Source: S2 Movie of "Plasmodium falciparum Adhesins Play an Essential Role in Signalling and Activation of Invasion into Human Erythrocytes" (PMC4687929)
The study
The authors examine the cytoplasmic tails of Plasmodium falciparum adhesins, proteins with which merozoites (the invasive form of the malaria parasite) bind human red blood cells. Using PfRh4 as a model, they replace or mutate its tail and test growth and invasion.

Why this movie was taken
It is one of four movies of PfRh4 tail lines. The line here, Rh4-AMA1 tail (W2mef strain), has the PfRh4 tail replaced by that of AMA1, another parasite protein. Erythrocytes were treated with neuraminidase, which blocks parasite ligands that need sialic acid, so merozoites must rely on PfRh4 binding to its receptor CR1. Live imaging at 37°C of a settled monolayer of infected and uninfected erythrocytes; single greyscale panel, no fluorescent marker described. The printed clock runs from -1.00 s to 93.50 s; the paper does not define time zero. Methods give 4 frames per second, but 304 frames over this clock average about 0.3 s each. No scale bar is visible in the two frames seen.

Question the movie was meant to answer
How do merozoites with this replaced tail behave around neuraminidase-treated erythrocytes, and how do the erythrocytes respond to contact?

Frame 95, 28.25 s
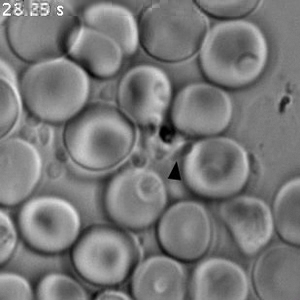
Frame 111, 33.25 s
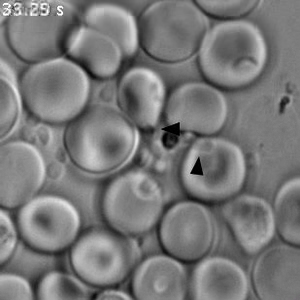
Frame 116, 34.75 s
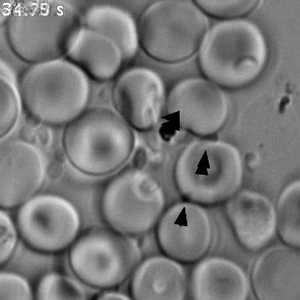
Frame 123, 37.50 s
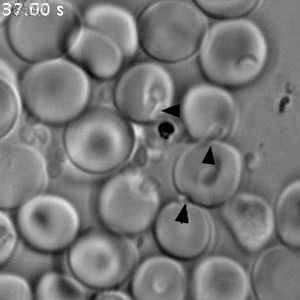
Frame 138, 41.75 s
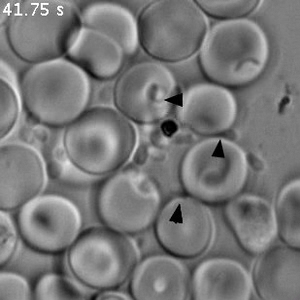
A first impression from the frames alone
A membrane pocket opens and closes for over a minute without resolving. Seen: a ring with granular contents forms by 26.75-27.75 s, opens at the margin by 36.5 s, closes at 51 s, opens again by 59.5 s, and remains a curved crease at the margin to the end. The early ring is wider than expected for one merozoite. Inference: this may be a stalled entry, several merozoites sharing one pit, or a rhoptry-derived membrane structure made without entry. Established: such vacuole-like structures form when merozoite motility is blocked by cytochalasin. Sliding of the host over external bodies is the plain alternative.

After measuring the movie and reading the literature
Red cell sliding over an outside parasite
A ring that seems to open and close in one red blood cell is probably the outline of a parasite lying outside it, covered and uncovered as the loose cell shifts, although the ring also moved partly with the cell for some of the time.

What counts against my reading comes first. The ring does not stay simply still: it follows about half to three quarters of the host's sideways motion at 32-50 s (slopes 0.53-0.73), and most of its small vertical motion at 51-57 s (0.78-0.87). Rim signal in the template may inflate these, but some drag or adhesion is plausible. Depth and junction formation cannot be tested in this single-plane, unlabelled film.

The ring itself is real. It begins at 26.0-26.75 s in one erythrocyte and an arc lasts to the end. Just before, dark bodies sit outside that cell's upper margin; the cell rises about 13 pixels over them, and the ring emerges within a few pixels of one body. That they are the same object is inferred.

The strongest evidence is the one complete closure and reopening, at 51-57 s. The host moves 12-16 pixels right and back while the ring moves 4; four estimates of the sideways slope give 0.21-0.29. A vacuole truly inside a cell in S4 gives about 1. In this episode (1 of 1), covering by the cell's contour accounts for most of the apparent closing. The first opening, at 32-36 s, is not separately explained this way.

Two other instances show that the optical effect occurs. In S2, left, two bodies watched in the open look like the same bright-edged rings once a cell moves over them. In S1 (1 of 3 other movies) a body under an erythrocyte cuts its margin, lies free, and is covered again at nearly the same place. S3 showed no clear case in the frames sampled. Entry in S4 looks different: the host later becomes small and round, whereas this host keeps its radius.

The ring measured 20-22 pixels, like a body in the open in S2 but wider than several covered bodies; this neither requires nor excludes more than one. The late crease is not a clean open notch.

The paper reports weak deformation and no invasion for this line in treated cells, and Figs 4 and 5 show low growth and localisation; none mentions the ring. The nearest opened work, PMC4344246, describes partial covering of merozoites by membrane. Overlap of an outside merozoite, perhaps lightly adherent, is therefore the best reading at about 75%; a passive dimple is the main rival. Stalled entry and a rhoptry-made vacuole lack support here.

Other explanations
Adherent merozoite in a real but shallow, passive membrane dimple (no junction): about 12%. For: partial co-movement with the host, long persistence, margin notch. Against: slope 0.21-0.29 in x during the closure. It grades into the best explanation.
Erythrocyte rolling with a pit at its substrate contact: about 6%. For: a basal contact point stays still in the lab frame, and partial slopes are possible. Against: bodies were already outside at the birth site; a matching ring surrounds a demonstrably free body in S1.
Stalled active entry: about 4%. For: persistence, notch. Against: no sphering or crenation seen; the source counts no invasion for this line in treated cells. No junction marker, so not excluded.
Several merozoites in one true pit: about 2%. Ring width is compatible but not demonstrative.
Rhoptry-made empty vacuole: about 1%. Contents look body-like; no marker, and not directly testable here.
Drift, focus or compression artefact creating the ring itself: rejected; debris is stable and the ring persists.

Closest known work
Nearest: PMC4344246 (opened, passages): live imaging of merozoites deforming erythrocytes, including partial covering by membrane; links echinocytosis to rhoptry release. Same: partial membrane cover. Differs: no ring followed through covering and uncovering in the passages read. What is left as new is only a note on how outside bodies can mimic a pocket.
PMC4687929 (source; opened): same movie, weak deformation and rare penetration.
PMC4184798 (opened, passages): theory of membrane wrapping; could explain draping, not a film of it.
PMC2816683 (opened): staged organelle release; only cites the 1979 cytochalasin paper, which I did not read, so the vacuole analogy is untested.
PMC10721198, PMC7269671: titles and openings only.

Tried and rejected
The whole-ring template with rim jumped to the rim at frames 169-177; replaced by a tighter template and an independent host-border tracker, with all epochs then tested. The circle-fit S4 control diverged (slopes 0.26 and 0.20, host range 37 px) and was replaced by border templates. Crest diameters hopped between edges. Covered-body tracking at S2 left was unreliable (range 9-10 px). Scores drop to 0.62-0.79 at frames 168-176, so mid-closure frames are partly excluded by the thresholds: 12 of 24, 19 of 24 and 20 of 25 kept.

